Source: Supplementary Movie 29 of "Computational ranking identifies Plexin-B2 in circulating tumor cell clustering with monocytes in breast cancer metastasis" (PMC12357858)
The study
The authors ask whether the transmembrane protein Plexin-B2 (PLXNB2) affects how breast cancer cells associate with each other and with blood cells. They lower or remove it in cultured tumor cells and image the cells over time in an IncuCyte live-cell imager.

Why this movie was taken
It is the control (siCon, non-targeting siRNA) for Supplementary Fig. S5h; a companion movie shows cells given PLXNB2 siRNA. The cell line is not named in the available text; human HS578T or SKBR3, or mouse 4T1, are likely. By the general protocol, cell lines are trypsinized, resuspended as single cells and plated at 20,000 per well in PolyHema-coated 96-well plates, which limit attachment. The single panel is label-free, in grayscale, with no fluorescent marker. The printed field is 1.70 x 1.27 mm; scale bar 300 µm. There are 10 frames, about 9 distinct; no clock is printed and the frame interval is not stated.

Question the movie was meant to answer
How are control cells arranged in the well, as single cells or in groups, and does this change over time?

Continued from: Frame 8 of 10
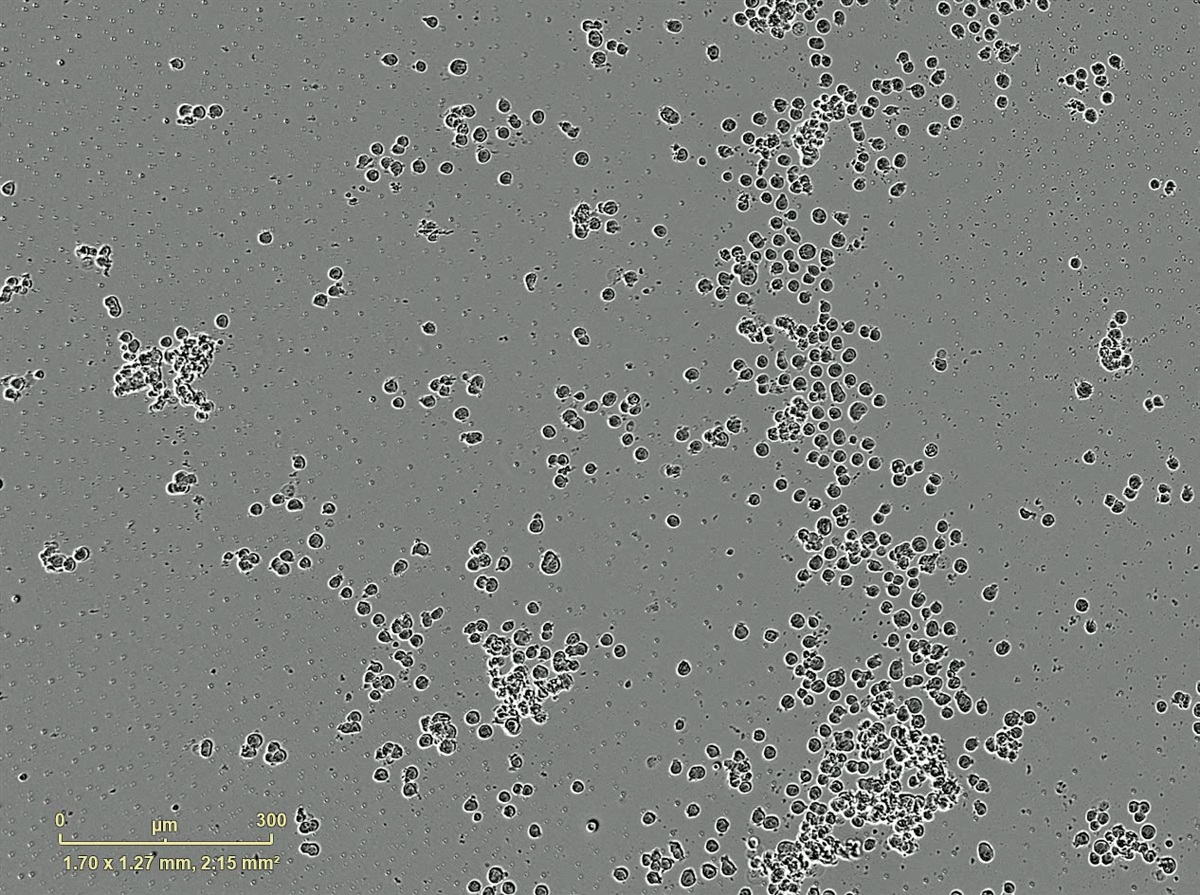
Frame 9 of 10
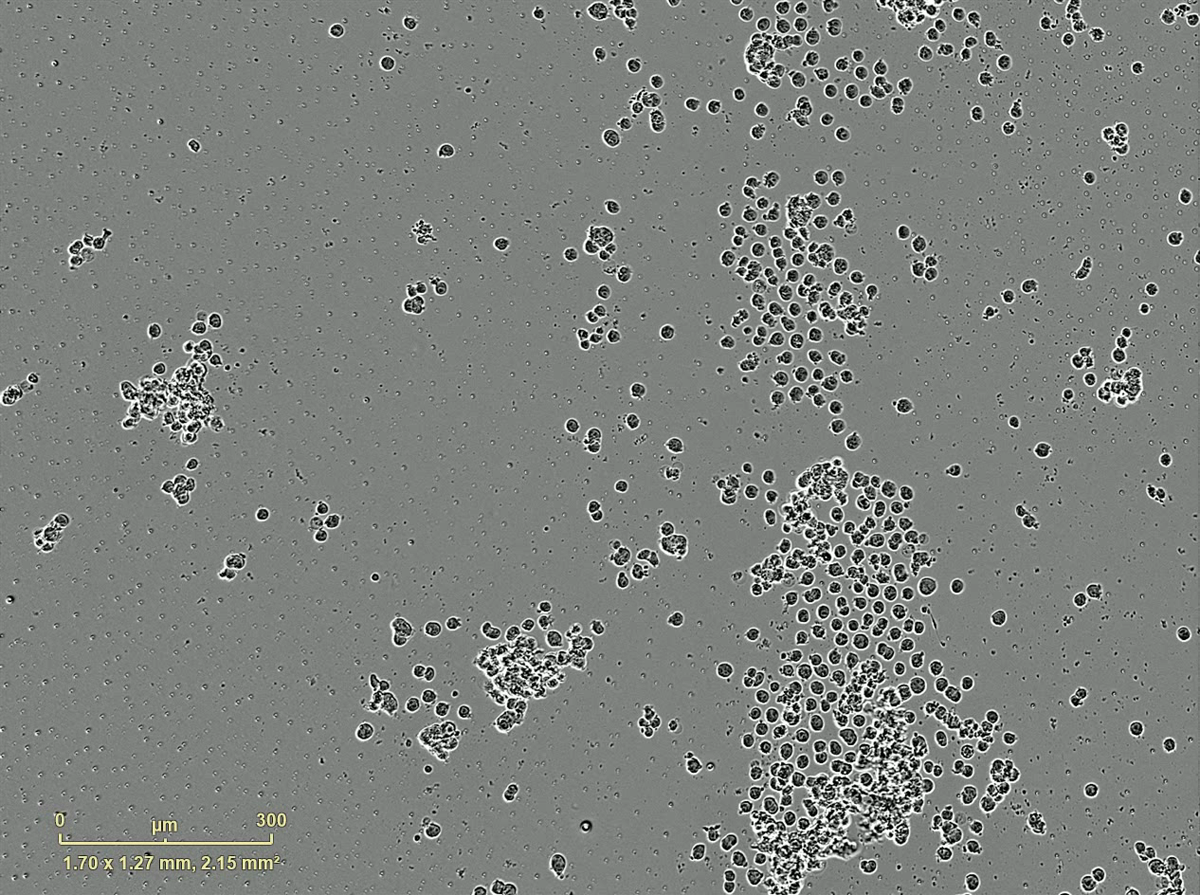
Control cells are now sorting into two states: clumps that last, and loose rafts that keep being rearranged. The mass in the first band persists for a second interval with much the same footprint, about 15,000 µm², drifting only some 35 µm. A bridge of merged cells has closed part of its cleft, but its outline is more irregular, not rounder. The core between the bands has also nearly held its place, and it has tightened: fringe cells are fewer, merged borders cover most of it, and its outline is smoother. Beside it, the small knot over the anchored remnant has turned from about ten distinguishable cells into one compact body. Such tightening is what new junctions and actomyosin tension would produce, so adhesion gains support. One caution is that a granular, probably dead body also stayed put, so persistence alone does not prove bonding.

The other band has split into three rafts, the lower two linked by a thin file of cells. Many raft cells remain round and evenly spaced, about 22 µm between centres for cells some 17 µm wide, without touching, so crowding has not made them bond. Within the lowest raft, however, the large mass has become a more continuous ridge, and a curved chain of merged cells lies at its upper edge. Fewer singles remain between the bands, probably swept into these groups.

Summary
These control breast cancer cells, rounded because the coating gives their integrins little grip, went from mostly dispersed to partly clustered. The movie has no clock and no stated interval, so I can give timing only by frame; frame 10 repeats frame 9. In frame 1 about half the cells were isolated and most others were in small groups. Through frames 2–5 the cells were carried into two loose bands, where they stayed round, barely separated or just touching, while the field's far side emptied. Frame 6 showed that crowding could reverse, as one band broke up, but merged cores had appeared inside the crowds. From frame 7, dense masses with merged borders stood out. One crowd's footprint halved, to about 16,000 µm², and then stayed near 15,000 µm² through frames 8 and 9 while its loose neighbours left. It drifted and reshaped but did not round up. Meanwhile the first band's side of the field lost most of its cells and the other band gained.

The likely sequence is collection, sticking on contact, then slow tightening by junctions and actomyosin tension, as in other spheroids. Junctions and tension were not imaged, and the adhesion molecules may not be cadherins: hyaluronan can hold triple-negative breast cancer cells together without adherens junctions [PMC12881594], and ICAM1 can drive clustering [PMC8358026]. Clumps remained bumpy, loose rafts persisted, and granular bodies suggest that some cells died.

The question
Control cells begin largely as singles and small groups (frame 1) and end as a mixture of dense multicellular clumps, loose rafts and remaining singles (frame 9). By a rough count, cells in linked groups of more than ten rise from about 4% to at least 20%, while isolated cells fall from about half to a third. Most of that fall is complete by frame 4; persistent dense clumps come later, in frames 7–9.

The movie answers the descriptive question clearly, but only partly shows that cells adhere. Drift, stacking and dips in the coating could contribute, few cells can be tracked, and cells enter and leave the field. It cannot show that Plexin-B2 is responsible. In the companion siPB2 movie, cells also form compact, merged clumps, but these stay small, roughly 5–25 cells, with no bands or large masses. The knockdown cells can therefore still stick; what differs in these single fields is the size of the gatherings. Whether that reflects Plexin-B2, or how the cells in each well were brought together, needs replicates and cluster size compared at matched times and local densities.

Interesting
First, many raft cells in frame 9 lie almost evenly spaced without touching, about 22 µm between centres, beside tightly merged clumps; in the frame 6 raft the spacing was nearer 19 µm. A thick pericellular coat, perhaps hyaluronan or mucins, could hold neighbours apart, although hyaluronan can also glue such cells together; flow or the coating's texture could space them too. I am confident of the spacing, not the cause. Particle-exclusion assays and hyaluronidase or mucinase would test it.

Second, cells repeatedly gather in similar bands, and fragmented, probably dead bodies slide 50–190 µm between frames while the well floor stays in register. Passive transport may therefore set how often cells meet, before adhesion acts. I am fairly sure that it contributes, but not that it acts alone: fibroblasts on low-attachment plates aggregate poorly when their own motility is reduced [PMC7787963]. Inert beads of similar size and density, or fixed cells, should form the same bands if transport is passive, and imaging without moving the plate would test for agitation.

Third, a pale, flattened remnant stayed fixed from frame 1 to 5, collected a loose group, and by frame 6 was covered by a knot of cells; a knot was still there in frame 9, when it was compact. Dead cells or released DNA might anchor or glue clumps, or clumping might only trap debris. I am confident of the position, but my confidence in the cause is low, and this is one case. Caspase and membrane-permeability dyes would locate death; DNase, caspase inhibition and calcium chelation would separate DNA stickiness, apoptosis and cadherin adhesion.

